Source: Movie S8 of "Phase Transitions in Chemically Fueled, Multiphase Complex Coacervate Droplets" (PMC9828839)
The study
The authors make cell-free droplets, as models of membraneless organelles, from a short peptide and the polyanions polystyrene sulfonate (pSS) and poly-U RNA (pU). A carbodiimide fuel converts the peptide to an activated form that binds polyanions more strongly; this form hydrolyses back with a half-life of about 45 s. They test how this reaction cycle controls droplet organisation.

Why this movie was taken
It is a control with pSS but no pU, at the lower fuel dose (15 mM), for comparison with 50 mM. Red is pSS labelled with Cy5. The usual mixture is 15 mM peptide and 5 mM pSS in 200 mM MES buffer, pH 5.3. Single-panel confocal fluorescence; the printed clock runs from 10.00 to 12.88 min, 73 frames, about 2.4 s apart. Scale bar 5 µm.

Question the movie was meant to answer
What happens to the number, size, shape and interior of pSS droplets late in a low-fuel cycle when pU is absent?

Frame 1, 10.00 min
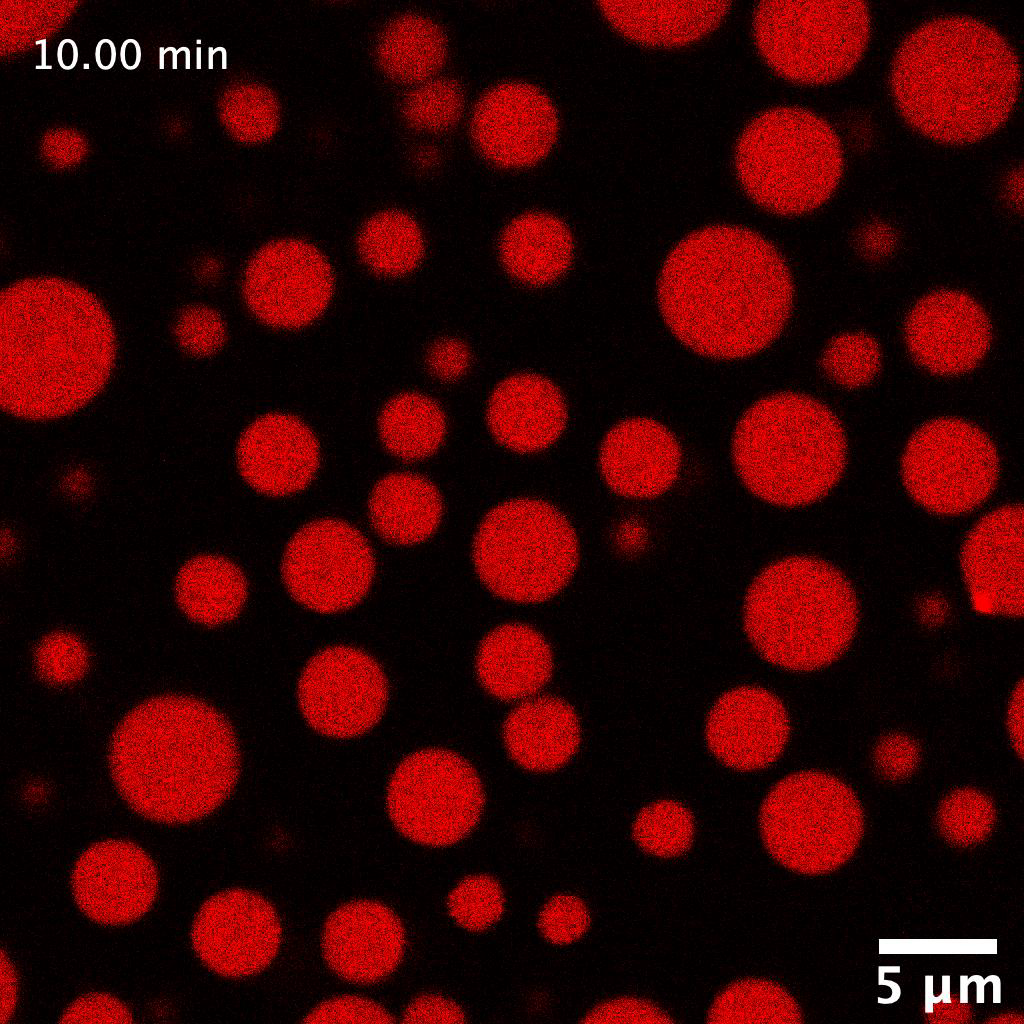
This is a cell-free model of a membraneless organelle: a cationic peptide and the polyanion pSS condense into liquid droplets by complex coacervation, with no membrane around them. The carbodiimide fuel converts the peptide's acid to an activated form, probably an anhydride, which loses negative charge and so binds pSS more tightly. Water reverses this with a half-life of about 45 s, so the activated peptide lasts only as long as fuel keeps remaking it. The Cy5 signal reports pSS alone, so peptide and activation state are not seen. Leaving out pU tests what pSS droplets do by themselves as a small fuel dose runs down.

At 10 min the pSS is still strongly condensed. Dozens of droplets, mostly about 2–6 µm across, stand against nearly dark solution, and the fainter small discs are probably droplets cut off-centre or out of focus. Their round outlines fit liquids shaped by surface tension, and their even interiors show no vacuole or separate pSS domain. Two droplets below the centre touch or nearly touch without having merged. One droplet at the right edge is an exception, with a pSS-dense spot at an angular corner, possibly a small aggregate stuck to its surface. Fuel is probably running low, but one frame cannot show whether dissolution has begun.

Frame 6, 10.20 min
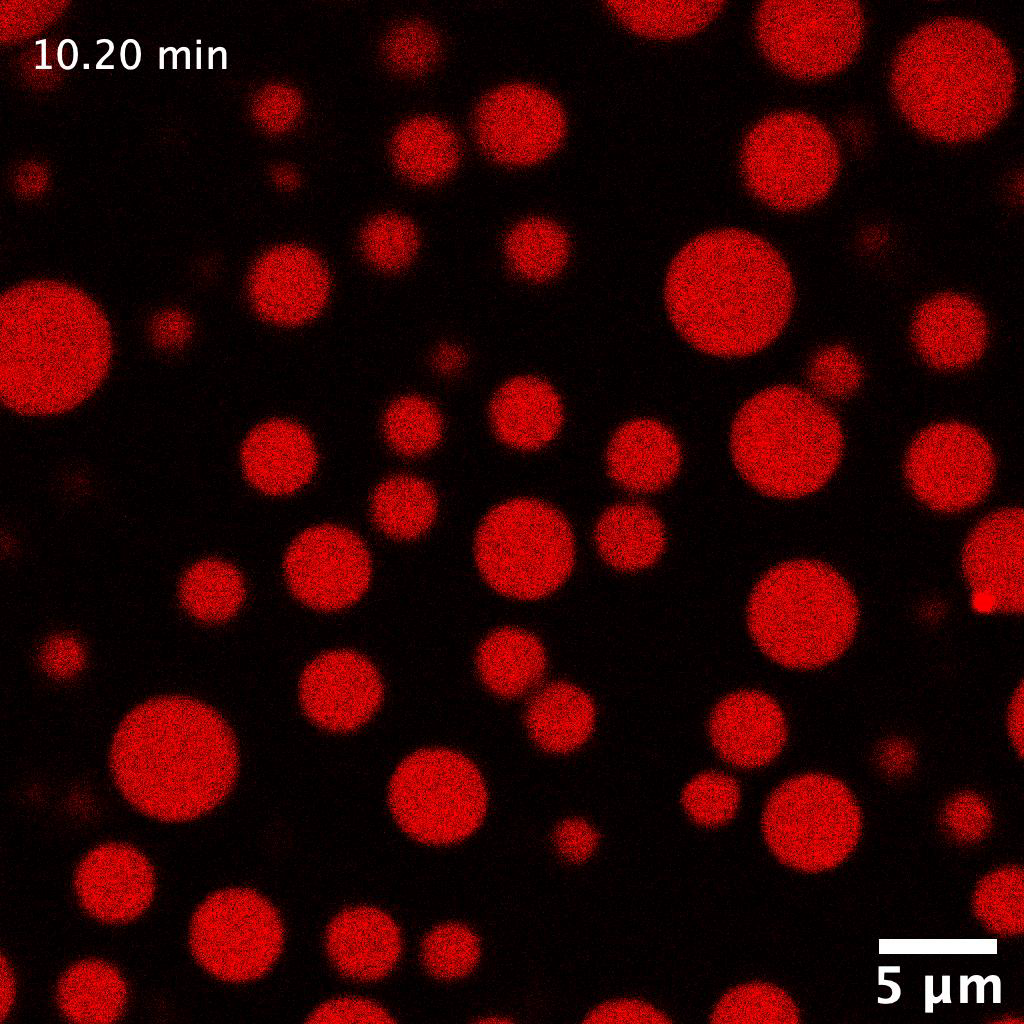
The droplets are now losing material: most in-focus ones narrowed by roughly 0.2–0.4 µm in 12 s, with smaller ones losing proportionally more, and several dim ones faded further. This fits fuel running out: hydrolysis outpaces activation, peptide loses its grip on pSS, and both probably leave across the droplet surface. Focus drift could add to the effect. Interiors stay even, so no vacuoles mark this stage of loss.

Fusion continues alongside. A small droplet below the centre drifted against a larger neighbour and within about 2.4 s was gone, leaving one round droplet that kept its size while others shrank. The droplets therefore remain fluid, with surface tension quickly rounding the product. A slightly oval droplet near the top has probably just absorbed a dim neighbour. The droplet appearing right of centre probably moved into focus rather than grew.

The earlier touching pair shifted around each other without merging. The pSS-dense spot now protrudes as a knob, supporting a surface-attached aggregate.

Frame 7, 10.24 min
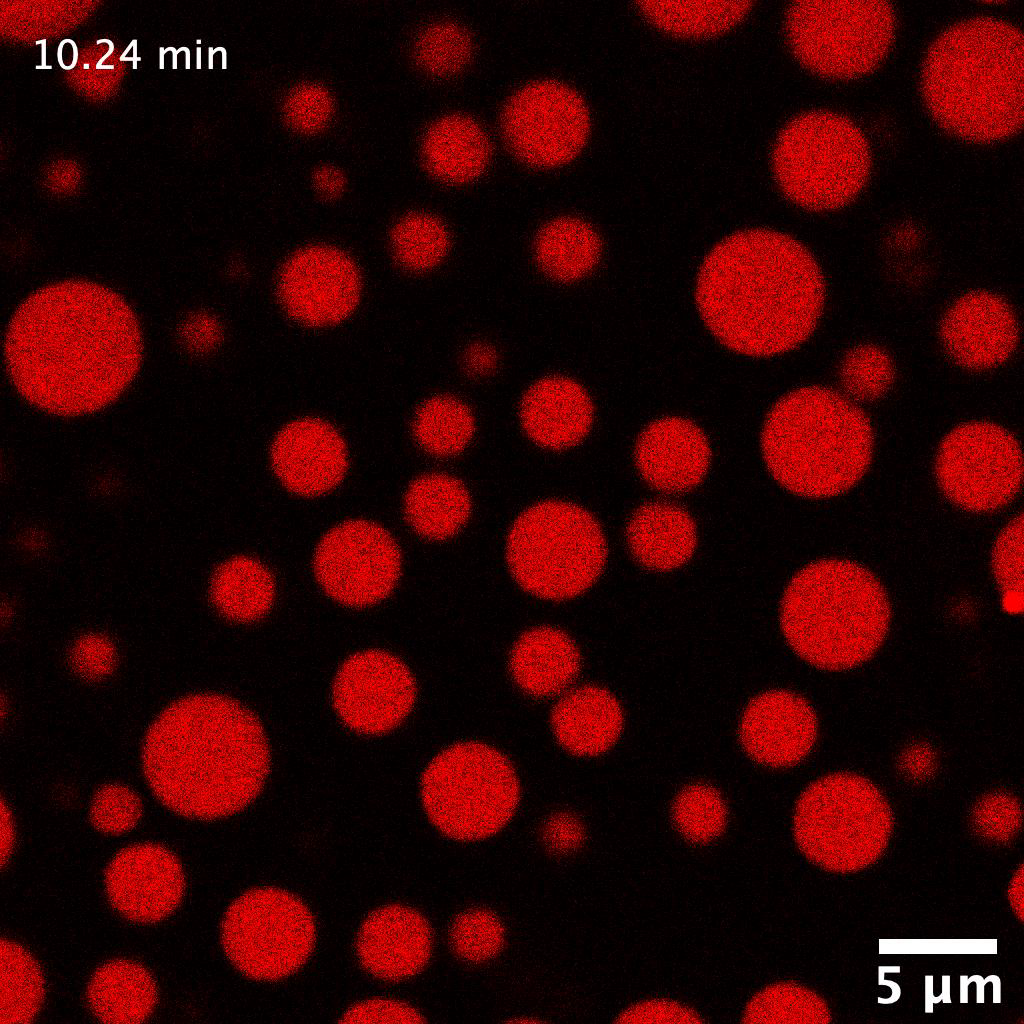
The droplets still behave as liquid: the slightly oval one near the top became round within about 2.4 s. Surface tension relaxing a distorted shape would do this, so the frame supports the earlier reading that it had just absorbed a neighbour, although the merger itself was not seen.

Nearly all droplets moved about 1.3 µm together with their arrangement intact, which points to a shift of the sample rather than droplet migration. Relative to them, a small droplet beside two larger ones and a dimmer one nearby both travelled nearly 2 µm the same way. Local flow, perhaps with Brownian motion, probably carried them, so close approach does not always lead to fusion. The touching pair also remains separate. The dense knob travelled with its droplet, consistent with attachment.

In-focus diameters barely changed, as expected if loss takes tens of seconds. Interiors remain even, without vacuoles, while brightening of a few dim droplets probably reflects focus.

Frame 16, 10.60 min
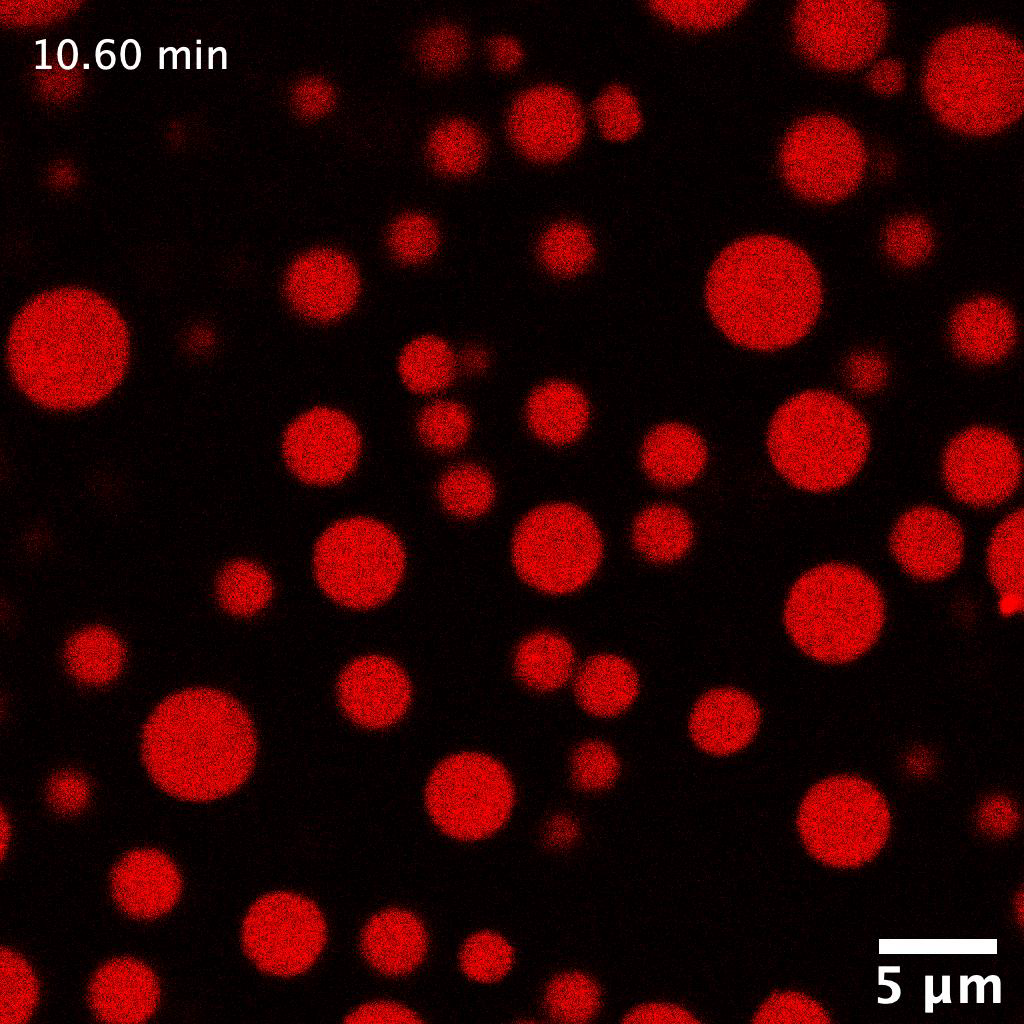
The droplets keep dissolving by losing volume while the pSS left inside stays dense. In 22 s most in-focus droplets narrowed by another 0.3–0.5 µm, close to the earlier rate. Because large and small ones lose similar widths, small droplets lose a larger fraction of their volume, so they should vanish first. Similar widths lost would fit release at the droplet surface as activated peptide hydrolyses, though focus changes could contribute, especially for small and dim droplets. Interiors remain even, without vacuoles.

Fusion partly offsets the loss. Near the left edge, a small droplet met a dim one and within about 2.4 s they were one round, wider droplet. Left of centre, small droplets drifted in between two larger neighbours, and both neighbours then widened abruptly. The lower jumped from about 3.4 to 3.9 µm between frames, with its partner unclear. The upper had a small dim droplet pressed to its side, which was gone 2.4 s later as it widened from about 3.0 to 3.2 µm, roughly the combined volume.

Several small droplets drifted into the imaged plane, so their appearance is not new condensation. Others slid past neighbours without merging, and the old touching pair remains separate, so contact often fails to cause fusion. The pSS-dense knob persists as its droplet shrinks, suggesting a more stable aggregate.

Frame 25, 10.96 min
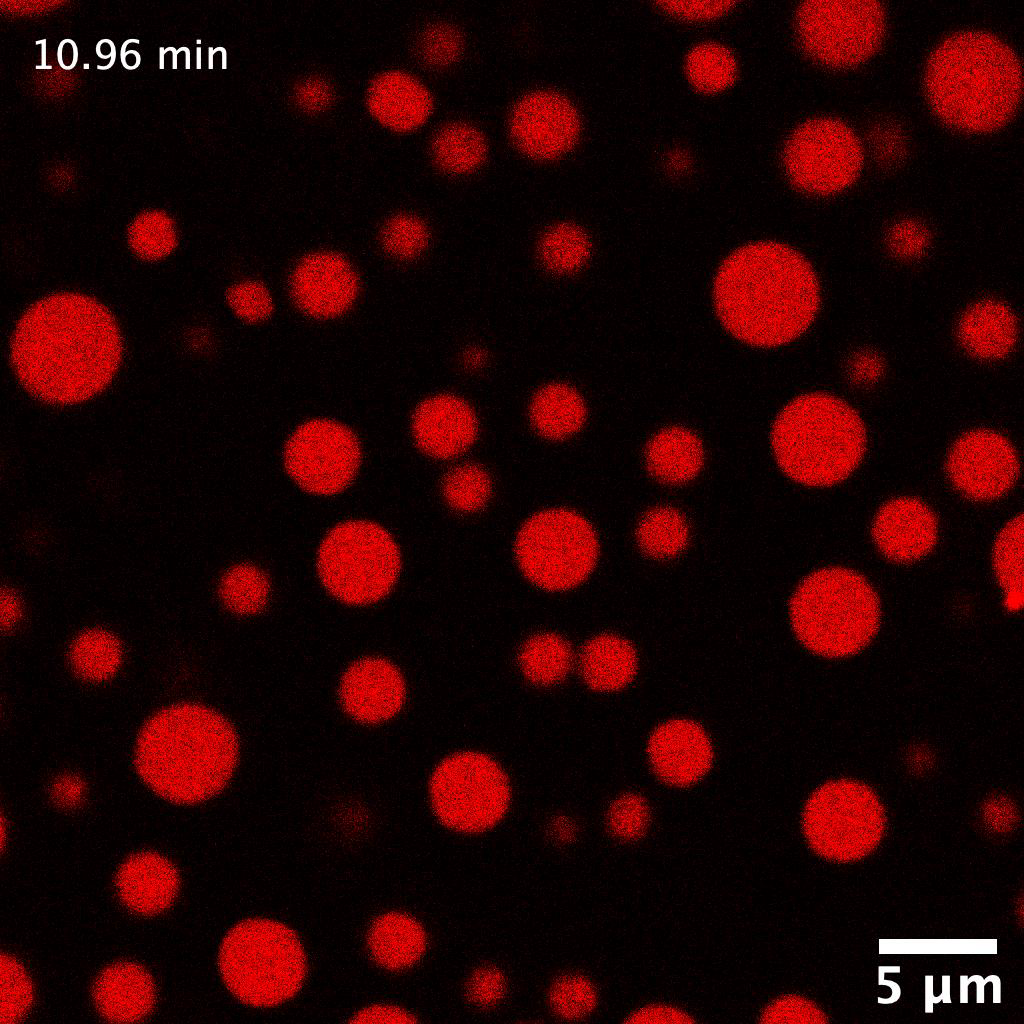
The droplets keep dissolving, now in a way that suggests loss scales roughly with volume. Large and medium in-focus droplets narrowed by about a tenth over 22 s, roughly 0.5 µm for the largest, or about a quarter of their volume. Small ones narrowed by about an eighth, so the scaling is only approximate, perhaps because small attached droplets also sink below the imaged plane. This loosens the earlier reading of equal widths lost and surface-limited release without excluding it. Peptide deactivating throughout each droplet could explain the trend: a 45 s half-life with little remaking would remove a similar fraction. In related single-droplet tracking, volume likewise decayed with a rate constant independent of size and matching hydrolysis (PMC9400878). The remaining pSS stays dense and even, without vacuoles.

Fusion continues. Two small droplets left of centre became one within about 2.4 s, its width matching their combined volume, so merging conserved material while hydrolysis removed it. A droplet near the bottom widened from about 3.4 to 3.9 µm between frames and was briefly oval before rounding, so it had probably absorbed a partner from outside the imaged plane. The old touching pair stayed separate, now side by side.

Several droplets drifted into or out of the imaged plane, so new discs are not evidence of fresh condensation. The dense knob persists.

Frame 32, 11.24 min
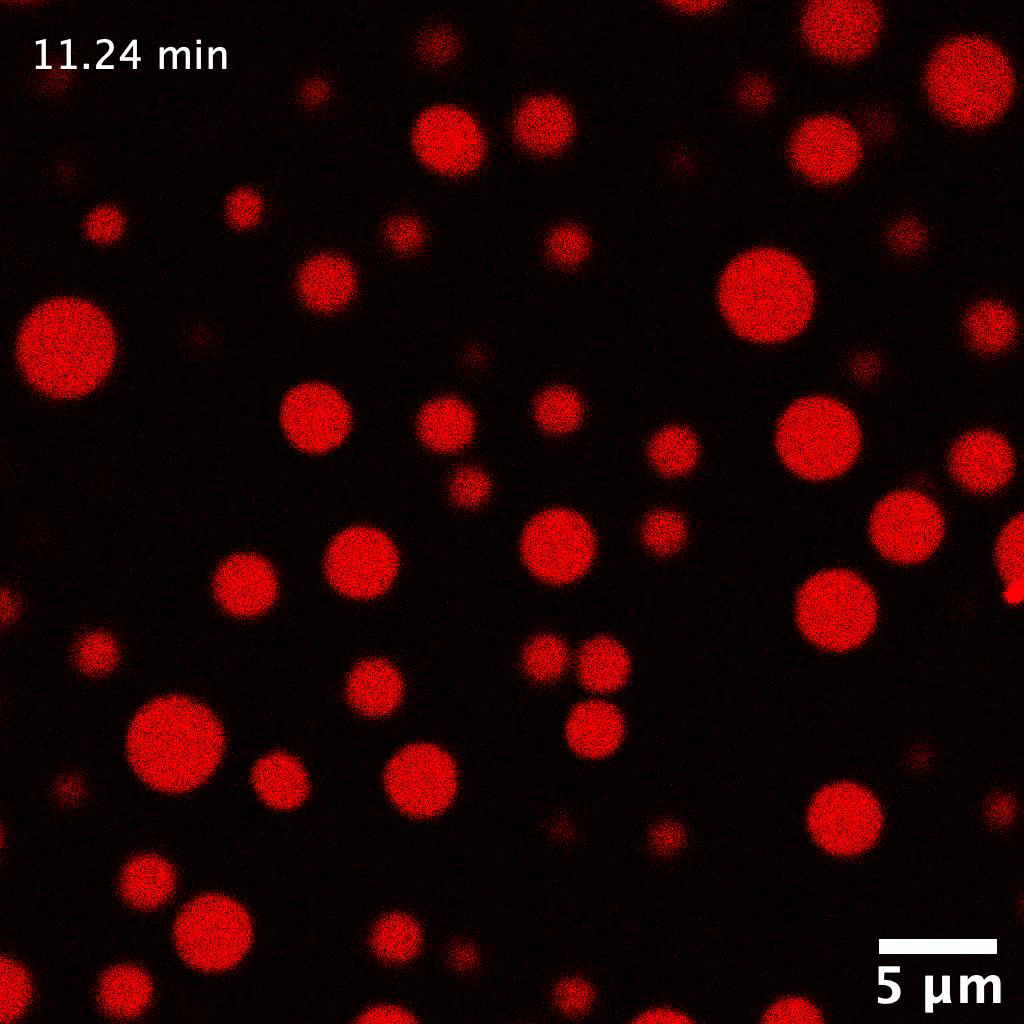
The droplets keep dissolving at a similar fractional pace: most in-focus ones narrowed by about another tenth in 17 s, so roughly a quarter of their volume left. The continued near-proportional loss supports peptide deactivating throughout each droplet with little remaking, although pSS exit was not tracked directly. Interiors remain even, without vacuoles.

Three fusions show that starting to merge can be the slow step, while rounding up is quick. Near the top, neighbours stayed close or touching for over 10 s, then became one wider droplet within about 2.4 s. On the left, a droplet that rose into the imaged plane met a neighbour, formed an oval and rounded up within about 5 s. Both products roughly match their parents' combined volume. Toward the right edge a dim droplet overlapped a sharp one, and 2.4 s later only one remained, widened from about 2.6 to 3.2 µm, so here merging followed almost at once. Probably a thin solution layer, or a depth offset, delays merging in some pairs until a bridge forms and surface tension acts.

The old touching pair still resists fusion, even with a third droplet beside it. The dense knob stands out more as its droplet shrinks, consistent with a slower-dissolving aggregate.

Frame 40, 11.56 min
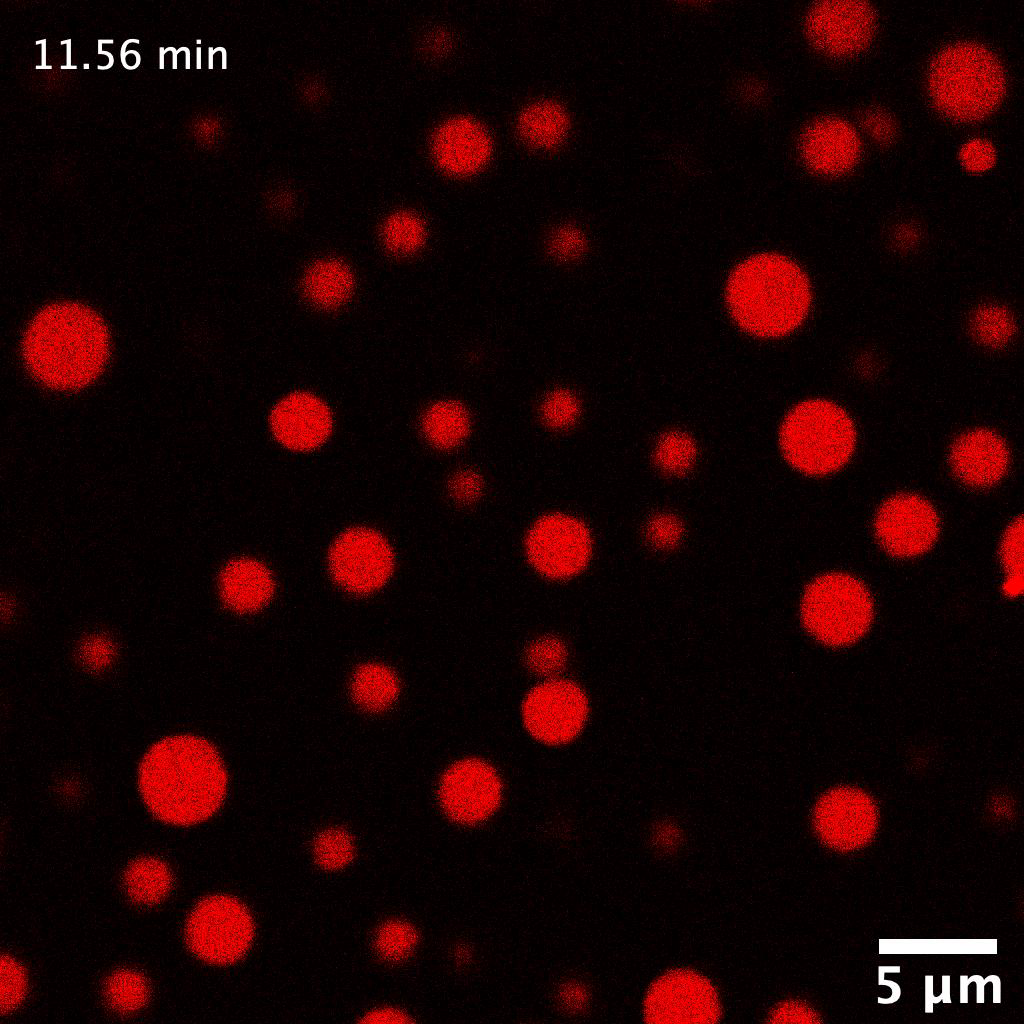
The droplets are dissolving slightly faster. Most in-focus ones narrowed by about an eighth in 19 s, losing roughly a third of their volume, compared with about a quarter in the previous interval. Loss still scales with droplet size, but its implied half-life is now nearer 30–35 s than 45 s, so volume is not simply tracking activated peptide. Probably a threshold amount must stay dissolved before pSS condenses, so droplets shrink faster than the peptide pool as they near that limit. Interiors remain even, without vacuoles.

Fusion continues. Below the centre, two of three clustered droplets, including at least one of the long-unfused pair, became one round droplet within about 5 s, conserving their combined volume. Their earlier separation was therefore not permanent incompatibility. The out-of-focus third still abuts the product unmerged, favouring a depth offset. Near the top, a dim droplet met another, formed an elongated pair, then became one round droplet within about 2.4 s. The dense knob persists.

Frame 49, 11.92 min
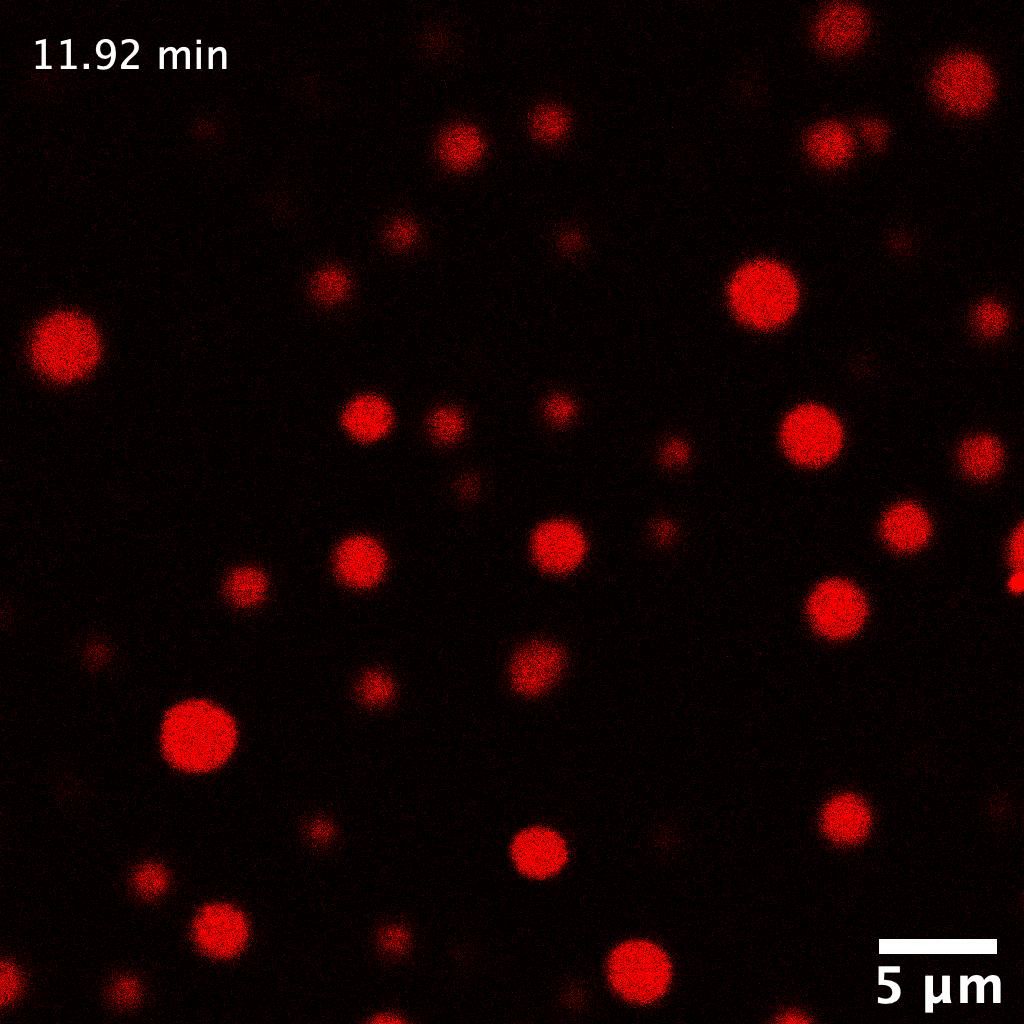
The droplets are dissolving faster still. Most in-focus ones narrowed by about a sixth to a fifth in 22 s, roughly 40–50% of their volume and an implied half-life near 25 s. This supports the idea that the activated peptide is nearing the level below which pSS no longer condenses. Interiors remain even, without vacuoles, and the dense knob persists.

Two droplet populations now stand out. Several, including the largest at lower left, wandered 2–4 µm in different directions, about what Brownian motion predicts for this size in water, while most stayed in place and are probably held on the glass. As attached droplets shrink, their tops could sink below the imaged plane, exaggerating their narrowing and the fading of small ones. Freely moving droplets narrowed less, by about 11–16%, and the largest has an implied half-life just over 30 s, so the loss is real but the stationary droplets probably overstate it.

Below the centre, the recent fusion product overlapped the dim third droplet for over 10 s, dimming as it probably moved to that droplet's depth. They now form one blurred oval, probably a fusion still rounding up, which supports the earlier depth offset.

